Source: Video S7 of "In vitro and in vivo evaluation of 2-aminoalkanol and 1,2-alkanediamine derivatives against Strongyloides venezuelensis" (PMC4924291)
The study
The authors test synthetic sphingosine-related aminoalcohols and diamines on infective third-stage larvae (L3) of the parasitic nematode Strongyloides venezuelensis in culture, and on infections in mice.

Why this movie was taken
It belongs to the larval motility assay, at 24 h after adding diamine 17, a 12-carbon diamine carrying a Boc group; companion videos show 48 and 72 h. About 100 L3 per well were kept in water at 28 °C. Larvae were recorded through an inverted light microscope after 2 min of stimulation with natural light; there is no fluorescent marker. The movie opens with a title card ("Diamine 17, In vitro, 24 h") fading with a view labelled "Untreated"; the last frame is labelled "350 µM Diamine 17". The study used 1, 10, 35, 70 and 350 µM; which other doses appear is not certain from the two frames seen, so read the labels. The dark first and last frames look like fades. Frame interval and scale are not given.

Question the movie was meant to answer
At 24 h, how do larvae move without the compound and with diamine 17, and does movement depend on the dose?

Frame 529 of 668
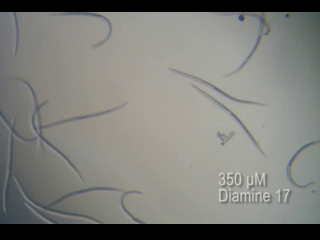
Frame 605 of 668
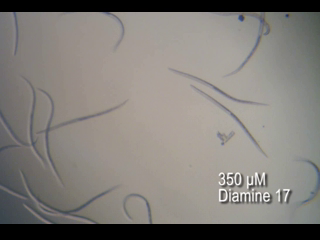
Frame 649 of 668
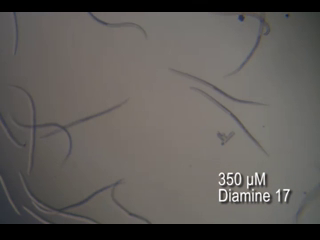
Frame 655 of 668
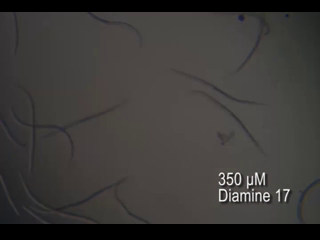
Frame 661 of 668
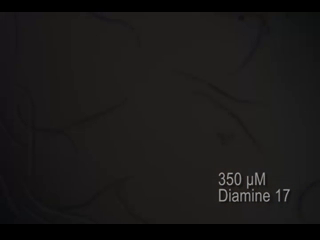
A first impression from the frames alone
At the highest dose larvae split into vigorous swimmers and nearly still animals instead of all slowing together. Seen: right-edge, top, bottom and left-group larvae keep making deep alternating bends at 350 µM, while neighbours in the same water hold their postures. My earlier measurements put the share of outline displaced after 12 frames at about 18% here and 54% in the control. One bending cycle took about 42 frames in a treated swimmer and about 36 in a control larva. Inference: the compound may act close to all-or-none in each animal, with differences in uptake, cuticle or sheath permeability, reserves or arousal deciding which animals stop. A simple graded block of muscle or energy supply would be expected to slow everyone. This rests on one small field per dose and one timed animal per condition, and the control also had still larvae.

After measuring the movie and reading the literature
High-dose worms: some still, several movers slowed
After a day at the highest drug dose, some parasite larvae lie almost still while neighbours keep bending, but there are in-between animals and most of the bending ones look slower than untreated larvae, so one small field gives no good case for an on/off effect.

After 24 h in 350 µM diamine 17, Strongyloides venezuelensis larvae in one field do not all behave alike. Of about 14 larvae sorted by eye, 7 bend deeply, 3 hold their shape and 4 lie in between. Debris stays fixed, so this is not drift. Moving and still larvae also share the 350 µM field in 4 of 4 other movies opened.

The reader took this as an on/off effect in each animal. That needs two things: few in-between animals, and swimmers as quick as controls. Neither is clearly met. One of the central pair, listed as still, flexes its front tip repeatedly, a rod rocks, and two left-hand larvae shift slowly. For the swimmers I measured how fast the image under moving bodies changes. All 5 mover regions at 350 µM take longer to halve their self-similarity (3.4-6.0 frames) than the six control regions (2.3-3.1).

That result is weaker than it looks. Adding one near-still region to each side gives an overlap. Dividing by apparent body width leaves 3 of 5 regions below every control region, with the right-edge and top swimmers within the control range (p = 0.052). The 35 and 70 µM regions overlap the control, so there is no clean dose order. Three of 4 other movies show slower 350 µM movement; diamine 18 at 24 h shows the reverse, one lively swimmer among motionless larvae. Fixed outline did not rise between 24 and 48 h, only at 72 h.

My reading is that larvae differ in sensitivity and resting activity, and that a dose about nine times the 72 h LC50 impairs them unevenly. This is inference. Uptake, cuticle permeability and death were not measured, and a short clip cannot meet the authors' two-minute criterion for death. Resting is real without drug: 23.4% of untreated S. ratti larvae were inactive at 24 h in a published table. The single 24 h control clip is reused in S4, S7 and S10, so those movies do not add controls.

The paper says inhibition depends on dose and time, and uses a 50% endpoint without describing individuals. Its two figures do not show motility. The nearest paper opened, PMC11458022, already grades drugged Strongyloides larvae from fast movement to sporadic movement at one end to none. What remains is a plain description of these clips. Tracking single larvae for 72 h with a viability dye and replicate controls would decide it.

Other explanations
1) All-or-none per animal, survivors unaffected (about 13%). For: still and moving larvae side by side; right-edge and top swimmers within control range after width correction; the diamine 18 swimmer (1.9 frames, 2.16 px/frame). Against: in-between larvae; three slower mover regions.
2) Ordinary resting L3 plus choice of field as the main cause (about 18%). For: untreated S. ratti L3 23.4% (SD 23.2) inactive at 24 h (PMC2217669); nearly still larvae in the control here (diagonal larva and curve beside the label). Against: fixed share of outline higher at 350 µM than in the matching untreated clip in 5 of 5 movies (three use the same control clip).
3) Crowding, focus or encoding (about 7%). For: crossing bodies shorten decorrelation, and the gap weakens with width correction. Against: debris fixed, cadence comparable, widths similar, thresholds do not change the direction.

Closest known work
Nearest: PMC11458022 (opened, passages), S. ratti L3. Same: larval motility graded 0-4 (fast continuous, slower continuous, slow discontinuous, sporadic at one end, none), the range seen here. Differs: that score was used for commercial drugs only, the related diamines and aminoalcohols were tested by migration; no per-animal distribution in the passages read.
PMC2217669 (opened, passages): S. ratti L3 with tribendimidine; percent inactive by dose and time, including untreated larvae. Differs: other drug, no speed of survivors.
PMC12114433 (opened, passages): S. venezuelensis with plant compounds; healthy / slightly affected / affected / dead; one adult dose 'most affected and some dead'.
PMC5883330 (opened, passages): its heterogeneity is between drugs, not individuals.
Left as new: only the observation in these particular clips for these compounds; no new principle.

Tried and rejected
Autocorrelation peaks as bending period: weak, not used. Line kymographs: several lines missed the body, so empty panels were not counted as stillness. Occupancy histogram as a bimodality test: confounded by static background. Frame-repeat cadence as the source of slowing: not supported. Apparent body width as the source of slowing: widths similar, but correction weakens the gap. My first draft's claims of 'no overlap' in general, of 35 and 70 µM lying between, and of more fixed outline at 48 h than at 24 h were dropped.

